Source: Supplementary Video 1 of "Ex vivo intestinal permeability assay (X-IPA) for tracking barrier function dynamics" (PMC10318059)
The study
The authors keep intact pieces of mouse gut alive in a six-chamber culture device, infuse a fluorescent tracer into the lumen, and image the tissue and surrounding medium over time to follow gut permeability.

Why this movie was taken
It is a proof-of-principle test of the assay. Colons from 14-day-old C57BL/6 mice are infused with 4 kDa FITC-dextran (green) in culture medium, without (Ctrl, top row) or with (EGTA, bottom row) 25 mM EGTA, a calcium chelator. Left column: green fluorescence of one representative colon per condition, seen from above by a Dino-Lite fluorescence microscope. Middle column: the same views in pseudo-colour from the analysis software, which segments out the tissue and measures mean fluorescence intensity (MFI) of the medium outside it. Right: plot of normalized medium MFI against time for three Ctrl (green) and three EGTA (dark red) colons. Frames are 15 min apart over 8 h; the clock is printed above the plot. No scale bar; the paper gives about 2 cm of tissue per view.

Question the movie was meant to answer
How does fluorescence in the medium outside the colon behave over time with and without EGTA in the lumen?

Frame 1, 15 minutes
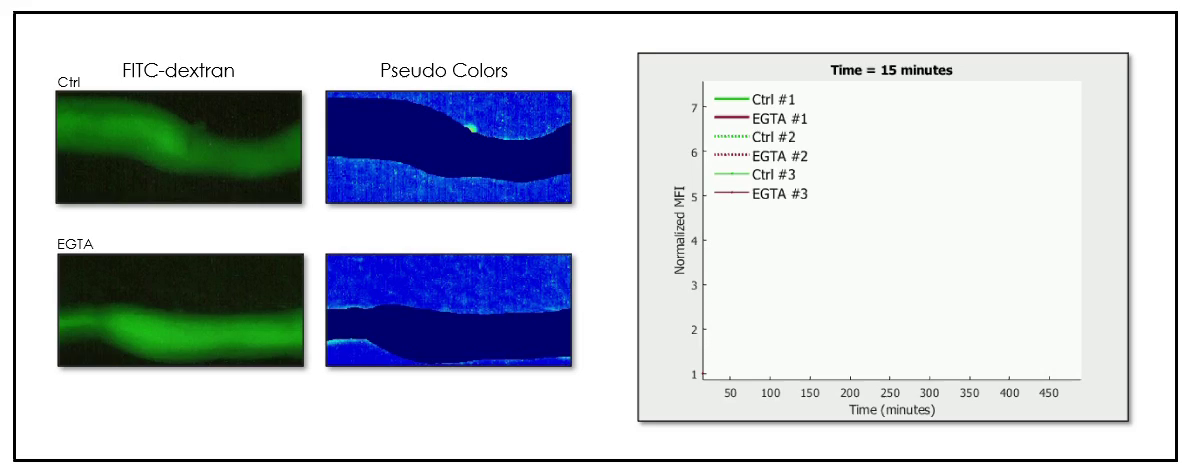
Each colon is a living tube whose innermost layer, a single sheet of epithelial cells, separates the lumen from the rest of the body. Tight junctions, supported by E-cadherin adherens junctions, seal the gaps between these cells. A 4 kDa dextran is too large to diffuse through membranes, so it should cross mainly between cells or through breaks in the sheet. It must then pass through lamina propria, muscle and serosa. With no blood flow to carry it off, escaped tracer can build up in the medium, so the MFI there reports leakage across the whole wall.

EGTA probes the junctions: E-cadherin needs extracellular calcium to hold neighbouring cells together, and in other epithelia calcium removal also opens tight junctions.

At 15 minutes both colons hold FITC-dextran inside, with dark medium around them and only low, patchy signal in the pseudo-colour maps, so neither wall shows clear leakage yet. The plot has no curves yet. Filling is uneven: the control is dimmer along one half and the EGTA colon narrows near one end, perhaps from muscle tone or uneven infusion. The small bright spot on the control's outer edge coincides with a tissue tag, probably attached mesentery rather than a leak.

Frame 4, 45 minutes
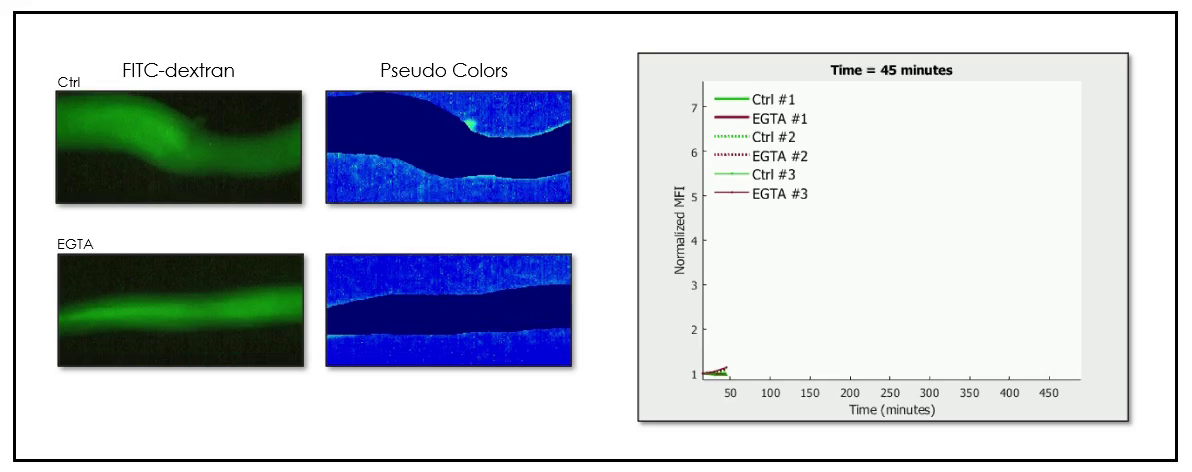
Leakage is barely registering and does not yet separate the groups. By 45 minutes the medium of EGTA #2 and #3 has risen to about 1.1 times its starting value, but Ctrl #2 is also near 1.1; EGTA #1 and the other controls sit at 1. The medium around the EGTA colon shown is no brighter than at the start, with no plume. If EGTA is loosening junctions, the delay is plausible: in cultured intestinal epithelia, junction proteins have left the cell contacts after an hour without calcium [PMC1444913], and escaping dextran must then cross the whole wall and build up in the medium.

The clearer change is in shape. The EGTA colon has straightened and slimmed, and its FITC-dextran is drawn into a narrower band, while the control has widened slightly. Smooth muscle contraction, perhaps paced by enteric nerves and interstitial cells of Cajal, could do this; so could altered filling pressure. The narrower, dimmer lumen therefore suggests displaced contents more than dextran lost across the wall. The control's bright spot remains at its tissue tag without spreading clearly.

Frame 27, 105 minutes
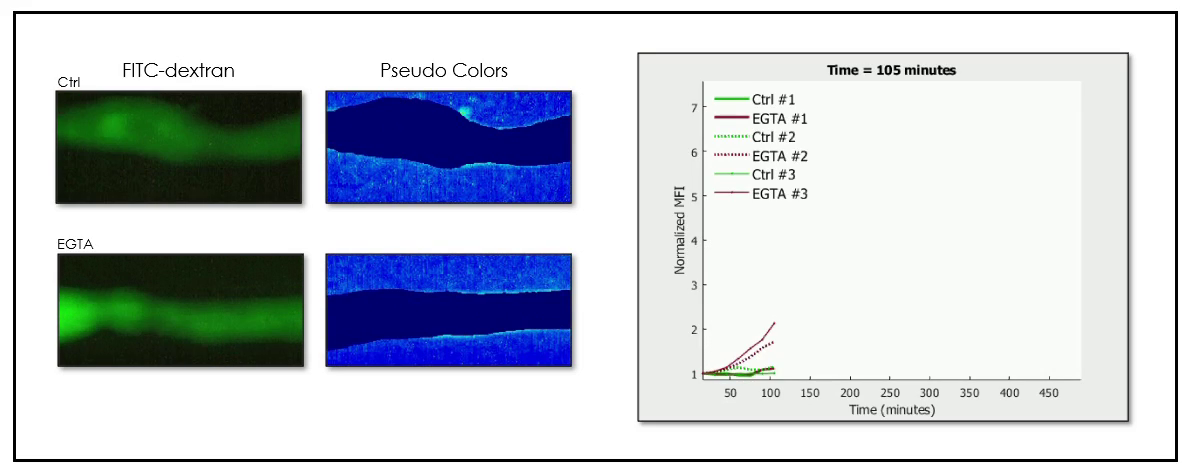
The barrier is now failing in two of the three EGTA colons: medium MFI climbs in EGTA #3 to about 2.1, steepening after 90 minutes, and in EGTA #2 to about 1.75. EGTA #1, at about 1.1, cannot be told from the controls (1.0-1.15). The climb over many steps suits junctions loosening over a broad area more than a sudden tear, though the plot cannot show the route.

The EGTA colon shown behaves like the slow third colon, not the leaky two: its medium is only slightly brighter than at the start, and the thin bright rim along its wall could be escaping dextran or light from the lumen. It stayed slim and poorly filled until about 75 minutes. Bright FITC-dextran then moves in from one end, the tube widens, and by 105 minutes a constriction pinches off a bulge, so the earlier slimming was reversible. Its muscle probably still contracts, suggesting that luminal EGTA has not stripped the calcium needed there.

The control shifts and dims, with bright pockets in a swollen segment, yet control medium barely rises, so redistribution is likelier than leakage.

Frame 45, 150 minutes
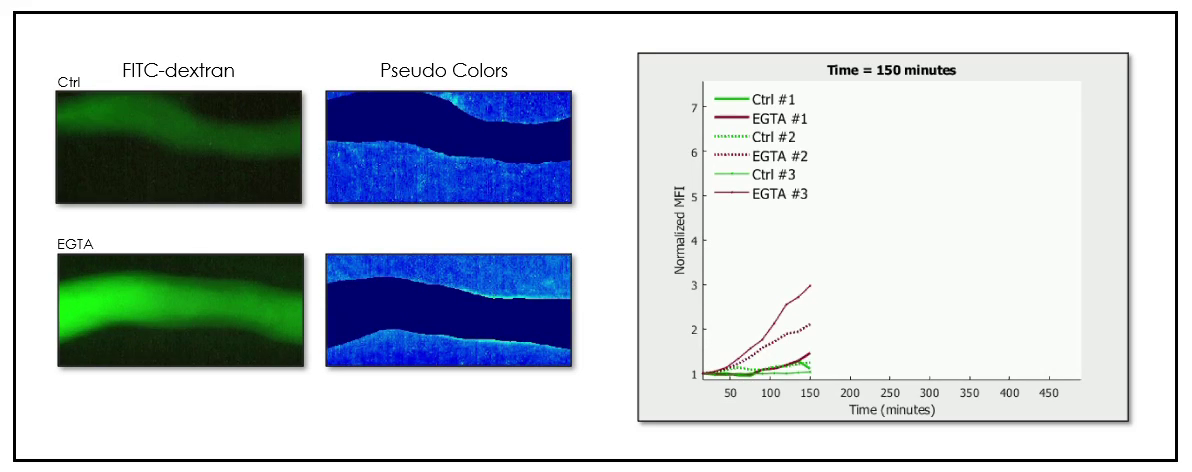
The late colon, EGTA #1, begins to leak as its own trace parts from the controls. It and Ctrl #1 rise together to about 1.3 at 135 minutes; by 150 minutes EGTA #1 is at 1.47 while Ctrl #1 has dropped to 1.1. EGTA #3 reaches about 3.0 and EGTA #2 2.1, both past their fastest rise. Controls stay near 1.05-1.25, with no sustained leak.

The EGTA colon shown loses its constriction by 120 minutes, then widens as bright FITC-dextran advances along it, and its medium brightens clearly for the first time. That timing matches EGTA #1 and not the other two, so this is probably EGTA #1. Its late start may then reflect late filling: as the fresh contents arrive they bring tracer, which steepens the outward gradient, and presumably EGTA, which opens junctions. Relaxing muscle or infusion pressure could drive the widening; calcium loss reaching the muscle is possible but unproven. Light spilling from the brighter lumen may add to the rim.

The control's bright pockets disperse and its lumen dims, probably by emptying, mixing or bleaching.

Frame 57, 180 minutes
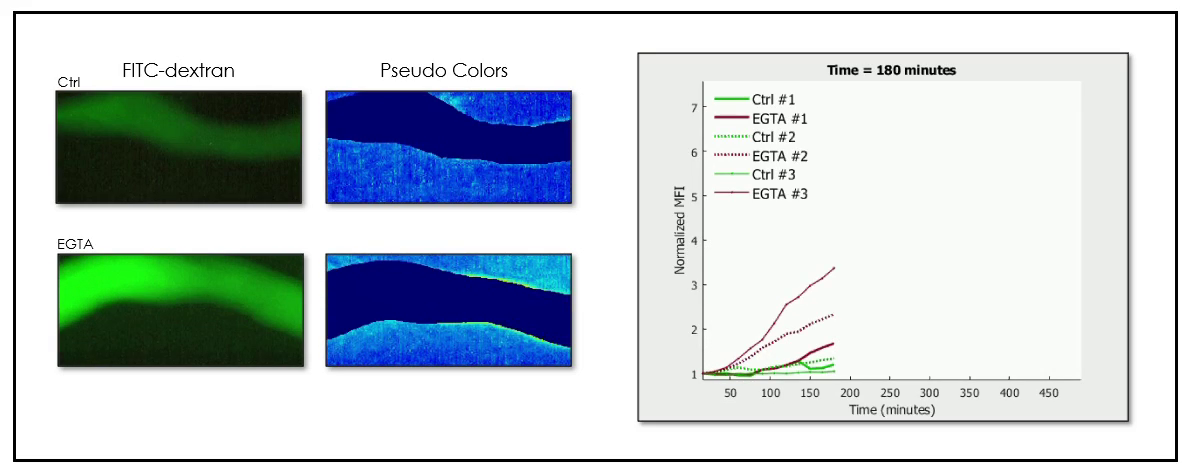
Dextran keeps crossing the wall of all three EGTA colons: by 180 minutes medium MFI reaches about 3.4 in EGTA #3, 2.35 in EGTA #2 and 1.7 in EGTA #1. EGTA #3 climbs more slowly than before, perhaps because its junctions are already largely open or its gradient is shrinking. Controls remain near 1.05-1.35, with Ctrl #2 drifting up and Ctrl #1 partly recovering from its dip, so a small leak or measurement drift is possible.

The EGTA colon shown arches and its tracer-rich end brightens further until part of the lumen exceeds the camera's range, probably as more FITC-dextran is infused. Its surrounding medium brightens on both sides, which fits broad leakage, although spill from the brighter lumen could contribute.

The control colon narrows along one segment at about 150 minutes, with tracer held on either side, and has widened again by the next image, at about 165 minutes. This is probably a smooth muscle contraction that relaxed, and the surrounding medium stays low throughout: its wall can squeeze its contents without obvious leakage.

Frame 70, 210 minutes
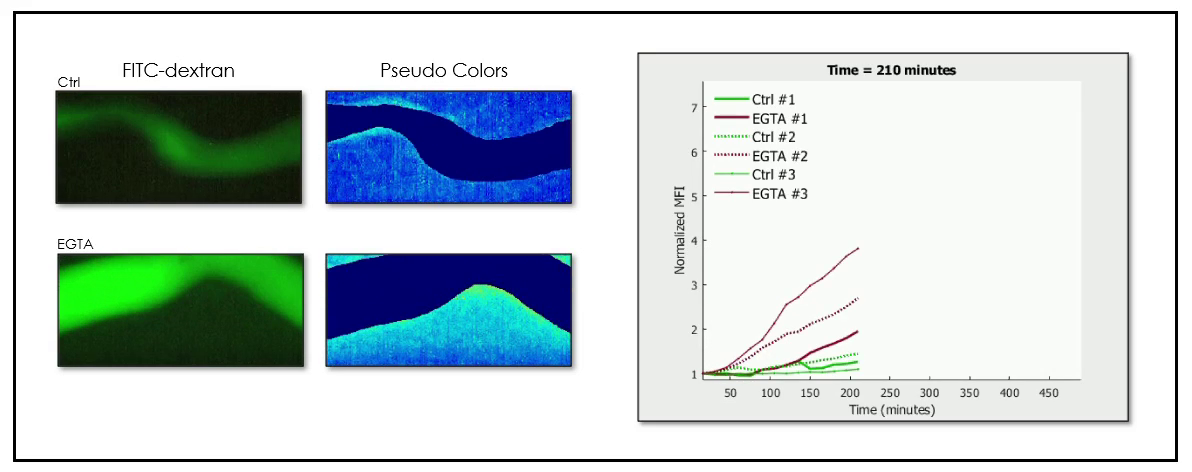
Dextran keeps escaping from all three EGTA colons: medium MFI reaches about 3.8 in EGTA #3, 2.7 in EGTA #2 and 1.95 in EGTA #1. EGTA #3 now rises at much the same pace as over the previous half hour, so its leak has settled rather than faded. The late starter, EGTA #1, keeps climbing, as if its junctions opened later but stayed open.

The EGTA colon shown bends into a sharp arch while its lumen stays full. Its medium brightens well away from the wall, which supports broad leakage; the brighter hollow under the bend may hold trapped dextran or gather spill from two nearby walls.

The control colon abruptly narrows and folds into an S, its tracer gathered into a bright band at the bend. Circular and longitudinal muscle probably contracted together. Control MFI stays near 1.1-1.45, with Ctrl #2 still creeping up, so even vigorous movement does not cause an EGTA-like leak.

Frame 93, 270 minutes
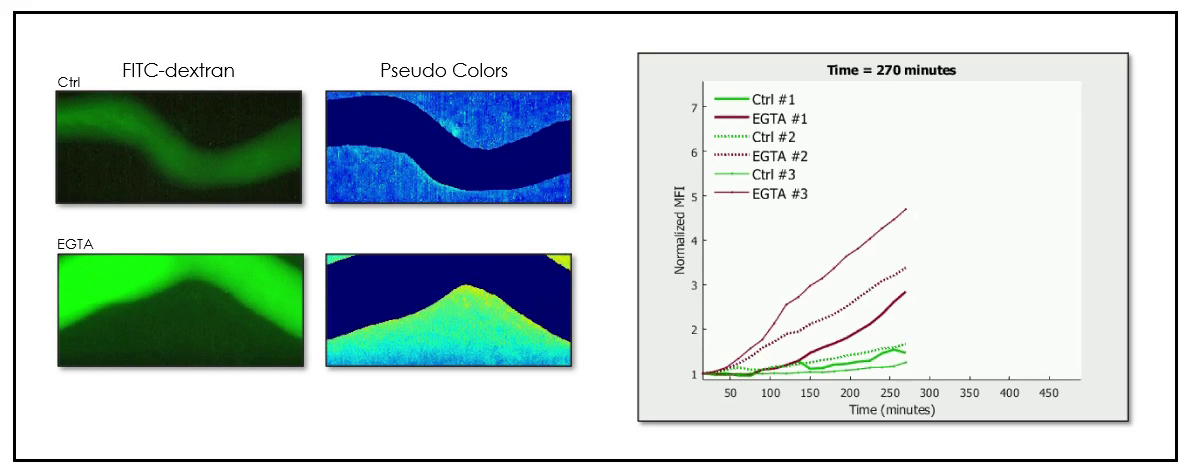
Dextran is still escaping from all three EGTA colons, and the late starter has sped up to become the fastest. EGTA #1 rises from about 1.95 to 2.85; its gain per 15 minutes grows from 0.15 to about 0.27 at 255 minutes, passing EGTA #3, then levels near 0.24. More junctions may be opening, or its gradient steepening. EGTA #3 (about 4.7) and EGTA #2 (about 3.4) climb almost linearly, so neither the tracer supply nor the outward gradient looks exhausted, and the junctions show no sign of resealing.

The EGTA colon shown brightens along the limb beyond its bend, so tracer is probably still spreading along the lumen. Its medium brightens most beside the wall and also farther out, as expected for dextran diffusing away, though spill from the lumen enhances the rim.

The control's narrowed segment relaxes by 240 minutes and its tracer evens out, while the S-bend persists, so circular muscle probably relaxed. Controls reach about 1.25-1.7; Ctrl #1 rises, then dips. This slow drift may include a small basal leak, but stays well below EGTA.

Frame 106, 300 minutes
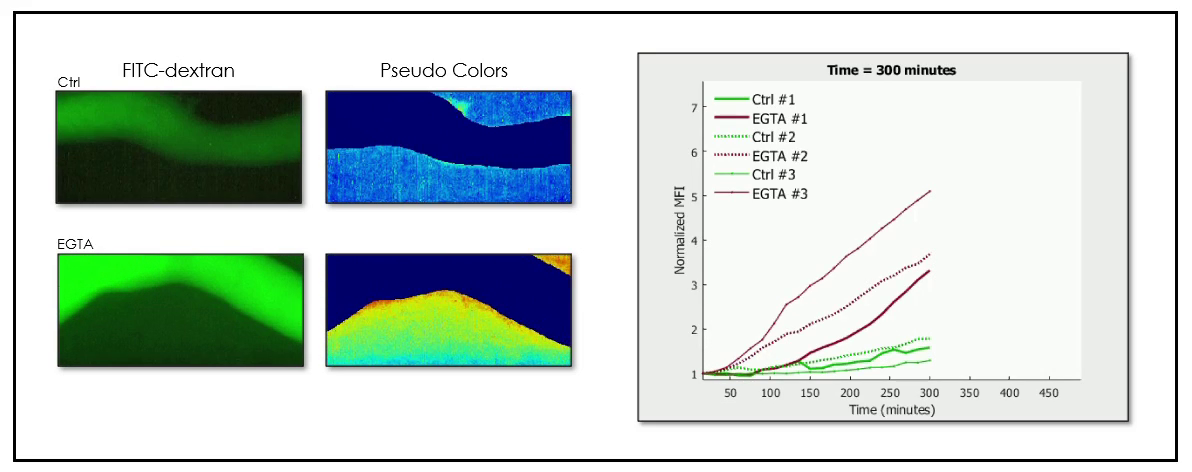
Dextran is still crossing the wall of all three EGTA colons, but EGTA #1 is no longer accelerating. Its medium MFI rises by about 0.2-0.25 per 15 minutes to 3.3, so supply and leakage may be coming into balance for now. EGTA #2 (about 3.7) and EGTA #3 (about 5.1) keep climbing, without a plateau.

The EGTA colon shown broadens and blunts its bend as its lumen fills, perhaps from infusion pressure against relaxed muscle. Its medium brightens outward from the wall, most strongly beside the fuller limb. Escaping dextran would do this, though spill from the wider lumen probably exaggerates the rim.

The control colon is refilling too. One end of its lumen brightens by roughly 15-25% while the limb beyond the bend stays unchanged, as if fresh FITC-dextran were arriving from that end; its earlier dimming therefore owed more to emptying or mixing than to bleaching. Its S-bend flattens, returns, then flattens again, so its muscle probably still contracts and relaxes, although drift of the tissue could contribute. A bright patch moves with its wall without spreading, suggesting attached tissue or, less likely, a small focal leak. Controls reach only 1.3-1.8.

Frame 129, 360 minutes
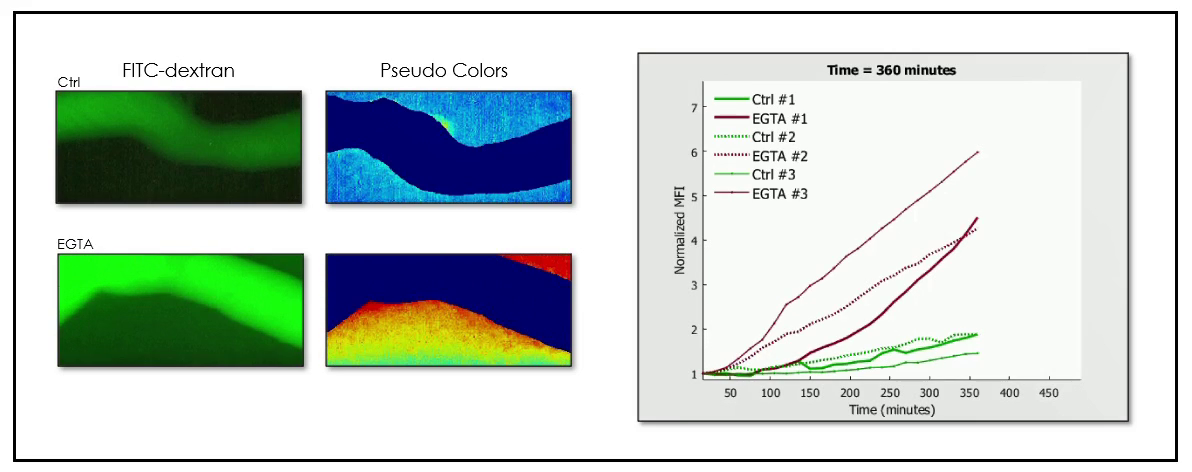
Dextran escape from EGTA #1 is speeding up again. Its medium MFI rises from 3.3 to about 4.5, by about 0.24 per 15 minutes until 330 minutes and then about 0.35, and it meets EGTA #2 at about 345 minutes and passes it (4.5 against 4.25 at 360). Its junctions may still be opening, or more tracer may be reaching leaky wall. EGTA #3 reaches about 6.0, and it and EGTA #2 keep nearly constant slopes, so their leaks show no sign of resealing.

The EGTA colon shown keeps its lumen full as its arch flattens slightly. Its medium brightens on both sides, most beside the bend and under the wall but also farther out, fitting continued leakage; lumen spill may strengthen the rim.

The control's refill now spreads past its bend, brightening the far limb by 10-20%, so the control wall also faces more tracer. The colon bends gently until 345 minutes, then its outline abruptly deepens into an S, probably by renewed muscle contraction, while its wall patch moves along without spreading. Controls reach only 1.45-1.9, still a slow drift or small basal leak.

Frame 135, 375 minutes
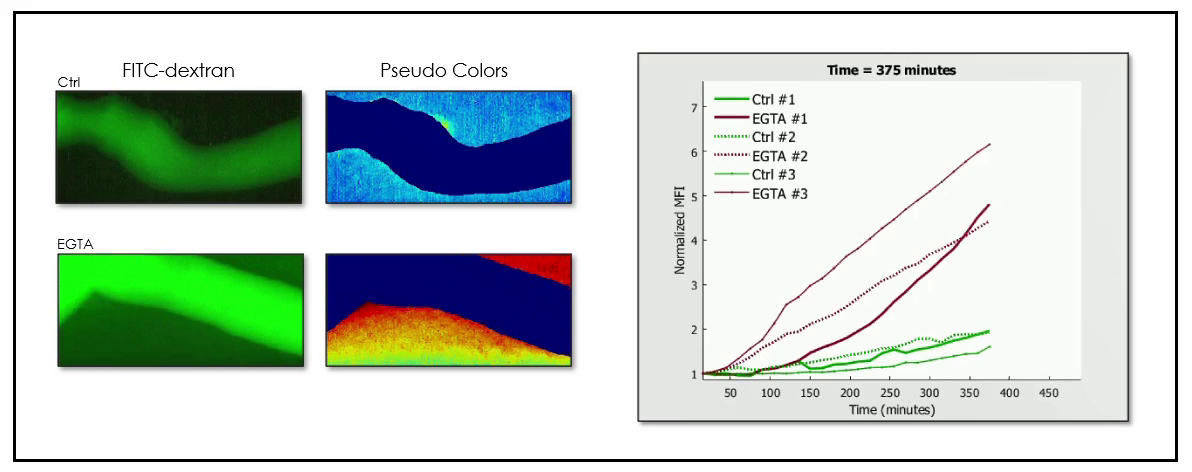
Dextran is still escaping from all three EGTA colons, with no resealing. EGTA #1 gains about 0.3 to reach 4.8, slightly less than in each of its two previous steps, so its leak is fast but no longer clearly accelerating. EGTA #2 (about 4.4) and EGTA #3 (about 6.15) rise by less, so the late starter still leaks fastest relative to its baseline. The EGTA colon shown stays full as its wall straightens beyond the bend, and its medium brightens farther from the wall, as spreading dextran would.

The control's raw view now shows the narrowed end and deep S that its map showed one image earlier, because the panels refresh slightly after the clock; the contraction therefore belongs between the 345- and 360-minute images. A faint curled tag on the wall at the bright patch strengthens the attached-tissue reading over a focal leak.

Ctrl #3 rises from 1.45 to 1.6, nearly as large a step as EGTA #3's. One point may be noise or movement, but a late basal leak is possible.

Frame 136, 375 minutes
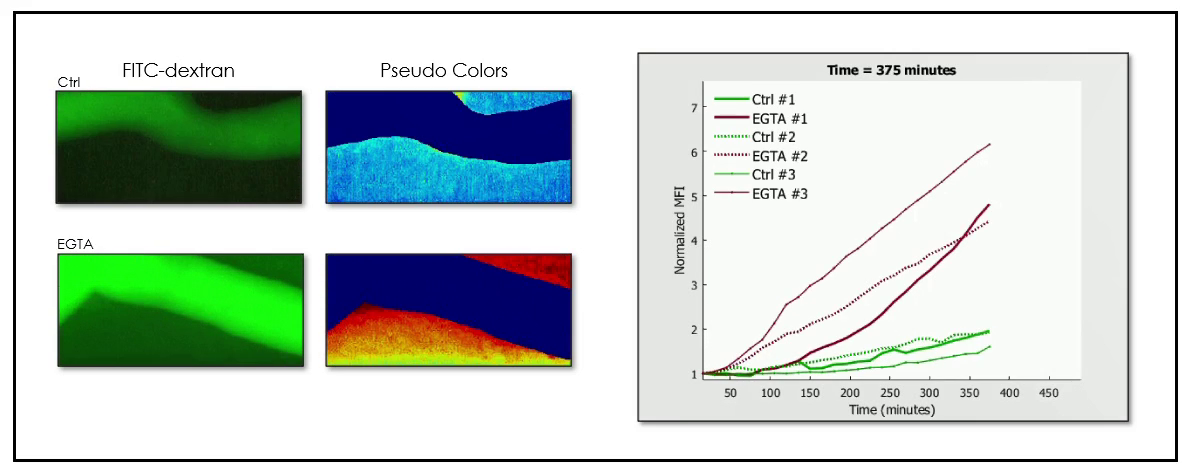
The control colon unbends without an obvious burst of leakage. Its sagging limb swings back across the view and the S becomes shallower, while the width at the bend stays about the same; only the end that had narrowed at 360 minutes is wide again. The swing points to a change in longitudinal muscle tone or passive repositioning, and the reopened end to relaxing circular muscle. The bright patch travels with the wall again and stays confined, fitting attached tissue. Where medium is visible both before and after the swing it barely brightens, so movement may account for part of Ctrl #3's step if that is the colon shown.

The EGTA colon hardly moves, yet its medium brightens further, both against the bend and well away from the wall. With the lumen's shape and position nearly unchanged, tissue movement is a poor explanation, so continuing dextran escape through a still-open barrier is likelier, with some spill at the rim.

These views have only now caught up with the 375-minute clock, so they belong to the step already plotted, in which EGTA #1 gained about 0.3.

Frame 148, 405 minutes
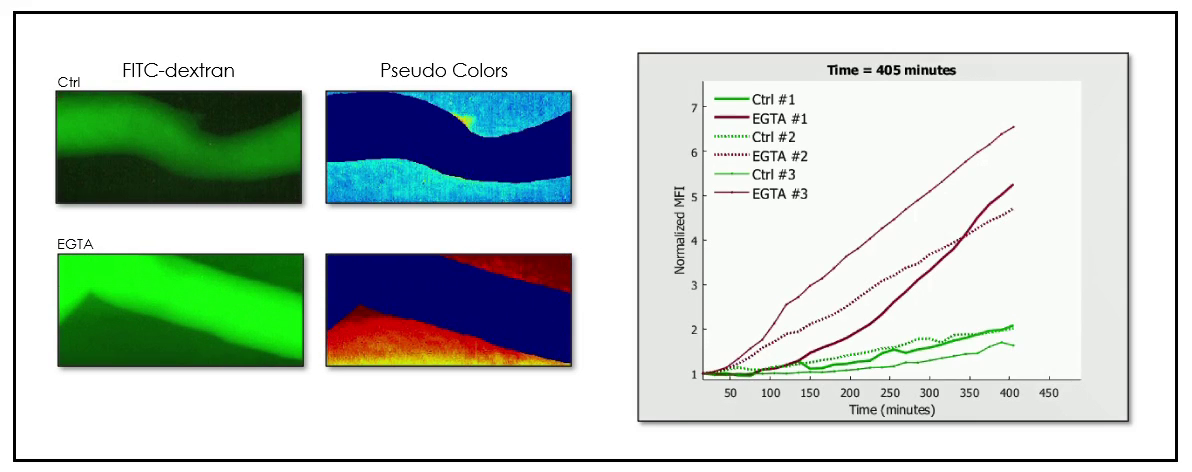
Dextran is still leaving all three EGTA colons, but the late starter has eased for two steps. EGTA #1 reaches about 5.25, gaining roughly 0.45 in 30 minutes instead of about 0.3 per 15, so its supply or gradient may be limiting the flux for now; so small a change could also be fluctuation. EGTA #3 (about 6.55) and EGTA #2 (about 4.7) keep climbing without resealing. The EGTA colon shown stays full as its wall smooths beyond the bend, and its medium brightens beside the wall and farther out, fitting continued escape plus some lumen spill.

The control colon swings sideways and its S deepens with little change in width, suggesting longitudinal muscle tone or passive repositioning. Its tag now projects clearly from the wall at the bright patch, where the mask counts it as medium, but it is so small that it lifts the mean by only about 1%. The broader medium brightens slightly as well. Ctrl #3 reaches about 1.7, then dips; Ctrl #1 and #2 reach only about 2.0-2.1.

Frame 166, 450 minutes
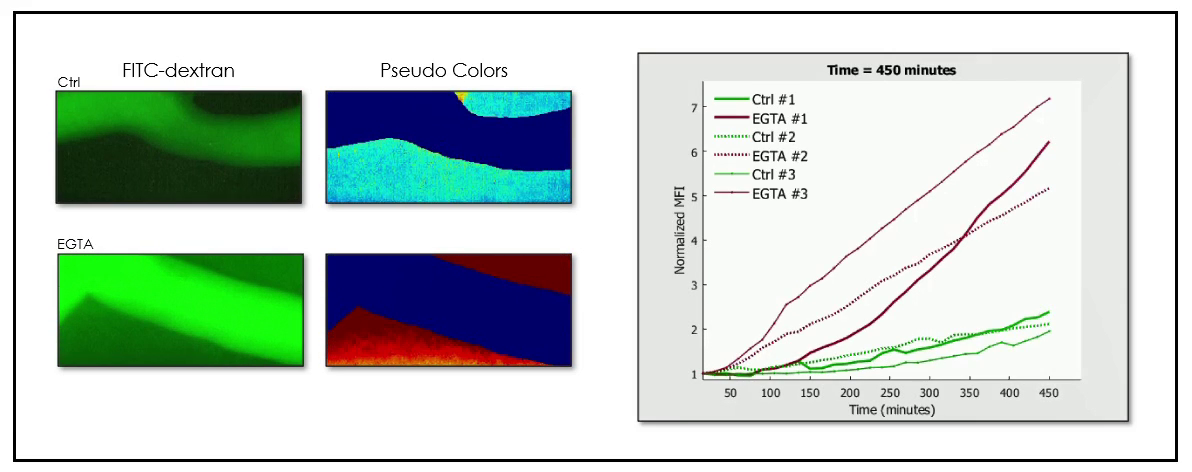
Dextran escape from EGTA #1 picks up again after its brief easing. Its medium MFI climbs from about 5.25 to 6.2, by 0.29 and then about 0.33 in each of two steps, so neither tracer supply nor gradient yet appears limiting. EGTA #3 (about 7.2) and EGTA #2 (about 5.15) keep rising without resealing.

The EGTA colon shown barely changes shape while its medium brightens progressively outward from the wall, fitting dextran spreading from a leaky barrier. More than half of its medium now sits at the top of the map's scale, which hides further rises there.

The control colon shifts sideways, keeping its S and much the same width, probably passive repositioning or longitudinal muscle tone. Its medium brightens faintly but broadly, even as the tag is carried to the edge of the view; the tag is too small to explain this, so slow basal leakage or background drift is likelier. Ctrl #1 reaches about 2.4, Ctrl #2 2.1, and Ctrl #3 resumes rising to 1.95, which again suggests a possible late leak.

